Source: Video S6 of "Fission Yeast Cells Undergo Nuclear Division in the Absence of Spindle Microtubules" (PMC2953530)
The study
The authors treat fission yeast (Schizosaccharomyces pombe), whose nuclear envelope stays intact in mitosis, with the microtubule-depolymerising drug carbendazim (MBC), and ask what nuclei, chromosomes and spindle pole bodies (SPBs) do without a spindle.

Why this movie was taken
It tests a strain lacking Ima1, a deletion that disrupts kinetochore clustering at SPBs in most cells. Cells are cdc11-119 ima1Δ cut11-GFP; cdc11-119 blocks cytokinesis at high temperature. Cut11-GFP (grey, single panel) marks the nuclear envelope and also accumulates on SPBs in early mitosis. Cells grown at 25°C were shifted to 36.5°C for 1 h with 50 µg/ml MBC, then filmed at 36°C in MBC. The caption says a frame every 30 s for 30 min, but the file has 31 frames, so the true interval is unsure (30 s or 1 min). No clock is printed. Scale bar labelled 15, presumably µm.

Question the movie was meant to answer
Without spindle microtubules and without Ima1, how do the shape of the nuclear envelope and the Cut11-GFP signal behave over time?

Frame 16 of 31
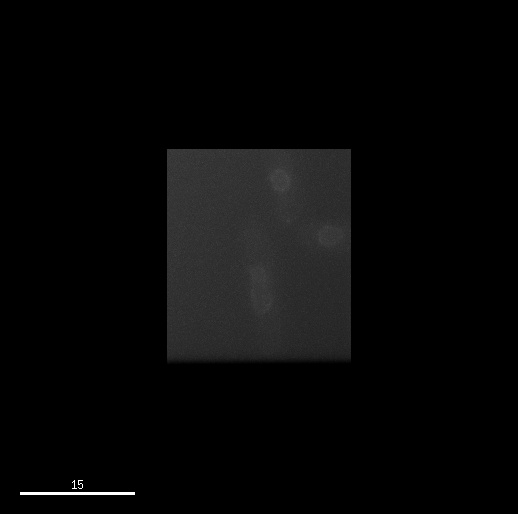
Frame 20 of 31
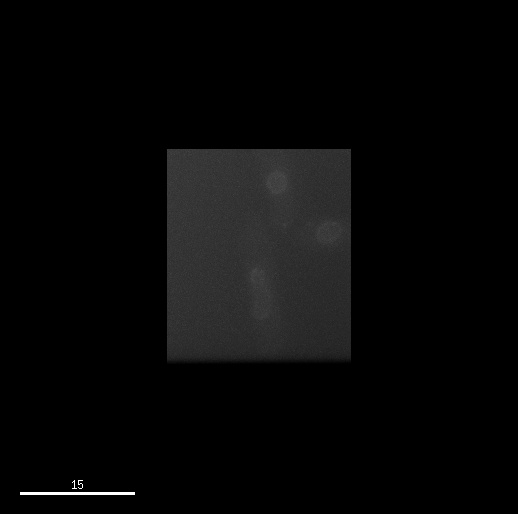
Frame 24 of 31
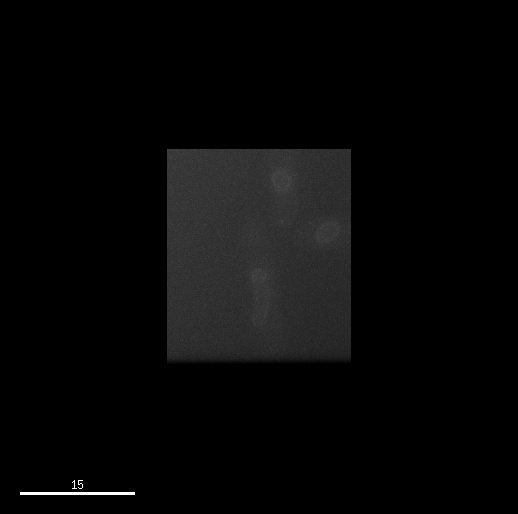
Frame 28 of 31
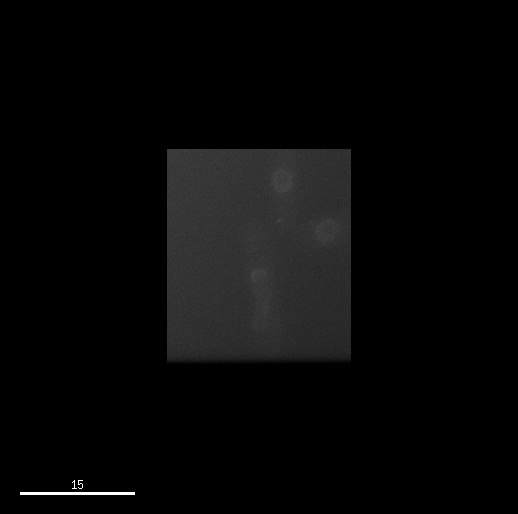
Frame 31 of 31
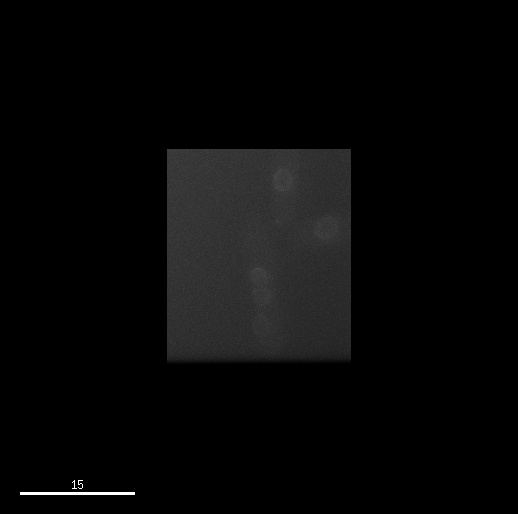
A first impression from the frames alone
The spindle-deprived nucleus ends as an apparent chain of three unequal lobes. Frames: the long portion narrows in frame 30. By frame 31 Cut11 outlines a rounded middle lobe between the earlier small lobe and a faint far lobe, with a stretch of very low signal before the far lobe. Established: closed mitosis normally gives one division plane and two daughter nuclei. Inference: an envelope with surplus membrane could bead like an unstable tube, or membrane could wrap scattered chromatin masses. Fission yeast has three chromosomes, so one lobe per chromosome group is conceivable if kinetochores are unclustered without Ima1, but no DNA label tests this. The movie stops just as the third part resolves, and the far lobe is blurred.

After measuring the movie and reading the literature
Spindle-free yeast nucleus appears to form three lobes
In one filmed yeast cell, a nucleus dividing without its microtubule spindle looks like a row of three unequal lobes in the last frame, an outcome the source paper already shows in cells that still have Ima1.

Three things could not be tested: whether the lobes are sealed, whether each holds DNA, and whether Ima1 loss matters. S6 has one label, one mitotic nucleus and no matched ima1-deletion movie.

Fission yeast keeps its nuclear envelope closed in mitosis and normally divides one nucleus into two along a spindle, as in control movie S1. In Video S6, in MBC and without Ima1, Cut11 leaves the two spindle pole bodies at about frames 7-8. The envelope then lengthens steadily from about 6 to 9 um. A small bright lobe forms at one end, with a long dimmer tube beyond it.

The reported ending is visible in the pixels of this 1 of 1 nucleus. In frame 31 the tube narrows into a rounded middle lobe and a fainter far lobe. Three axial peaks occur in 1 of 24 frames from 8 to 31. The second neck is about 6-7 background-noise SD below the values of frames 20-29, at a site chosen after the fact. Several measurements speak against complete separation. The neck stays above the cytoplasm above the nucleus, frame 30 is only a weak precursor, one neighbouring nucleus also loses sharpness in frame 31, and the small and middle lobes are still joined at a single threshold. The dip in width-summed signal favours a real narrowing over a tube leaving focus but does not exclude the latter.

Do controls do the same? In the movies lacking a spindle but not treated with the actin drug, 1 of 4 Ima1-containing nuclei shows a lobed chain (S3, and by peaks in only 2 of 9 sampled frames). S2 makes two bodies; S5 has one two-lobed nucleus and one with a protrusion.

The paper already covers the outcome. Figure 4 shows three masses in single cdc11-119 cells with Ima1, in one example each carrying a centromere I dot. The text gives 2-3 nuclear bodies in 30% of nda3-KM311 cells. Those cdc11-119 cells had 5-6 h of treatment, so repeated rounds may contribute, while S6 seems to show one mitosis. For the ima1 deletion the paper reports only rarer fission (14% against 34%) and unchanged ruffling, and does not describe this cell.

I conclude that the three-lobed appearance is there, and is best read as an example of the paper's irregular nuclear fission. Beading of surplus membrane and wrapping of scattered chromatin are untested causes. One lobe per chromosome group through Ima1 loss has no support here. Z-stack counts of lobes and chromatin masses in both genotypes through a single mitosis would decide.

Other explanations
(a) One bent or twisted tube leaving focus, about 20%. For: far lobe dim and blurred, one frame, one neighbour also less sharp in frame 31, neck signal above cytoplasm, no z-stack detail in the Methods passages read. Against: width-summed signal dips at the neck (165, against 268 and 232 on either side) while the small lobe is unchanged. It is made less likely, not excluded.
(b) Surplus membrane beading like an unstable tube. A possible physical cause inside the best explanation. Steady elongation followed by necks fits; membrane tension and volume were not measured.
(c) One lobe per chromosome group because Ima1 is missing, about 5%. The needed tests (DNA or centromere label, lobe counts in matched strains) cannot be run on these files. Against: three masses occur with Ima1 present, where centromeres stay with SPBs. The 75% clustering defect is a figure the paper cites from earlier work.
(d) Residual spindle. S6 has no tubulin label, so not excluded; S1 shows a thin bridge between two ends, not three broad lobes.

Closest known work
Nearest: PMC2953530 (opened), the source paper: three nuclear masses in Ima1-containing cells in stills and 2-3 bodies in nda3-KM311. Left as new: only that one ima1-deletion nucleus reaches a three-lobed shape on film. PMC2953529 (opened): commentary, describes two membrane-bounded clusters. PMC1993828 (opened, passages): mechanics of fission yeast nuclear shape, with microtubule-driven tethers and envelope fragmentation when Ran is perturbed; differs, since here MBC is present. PMC4813296, PMC7619396 and PMC4728079 (abstract openings in search results only): envelope expansion and lipid supply in closed mitosis; background only. Searches on Ima1 and nuclear shape found nothing closer.

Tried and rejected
First crop misplaced because the panel is offset, corrected with the mean image. Single-threshold component counting was unstable (two pieces in frames 28 and 31 only), so the axial profile was used. In frames 1-7 peak finding is confused by bright SPBs (frames 3 and 6 also gave three peaks), so they were not used as controls. The profile misses lobes visible by eye in S3 in several frames, so it undercounts. A focus change at frame 31 was tested with neighbours: mixed result, not a clean exclusion. My earlier wording that the neck falls to cytoplasm level was too strong and is withdrawn: it holds only against the strip just beyond the far lobe. No speed in minutes is given because the interval is uncertain.

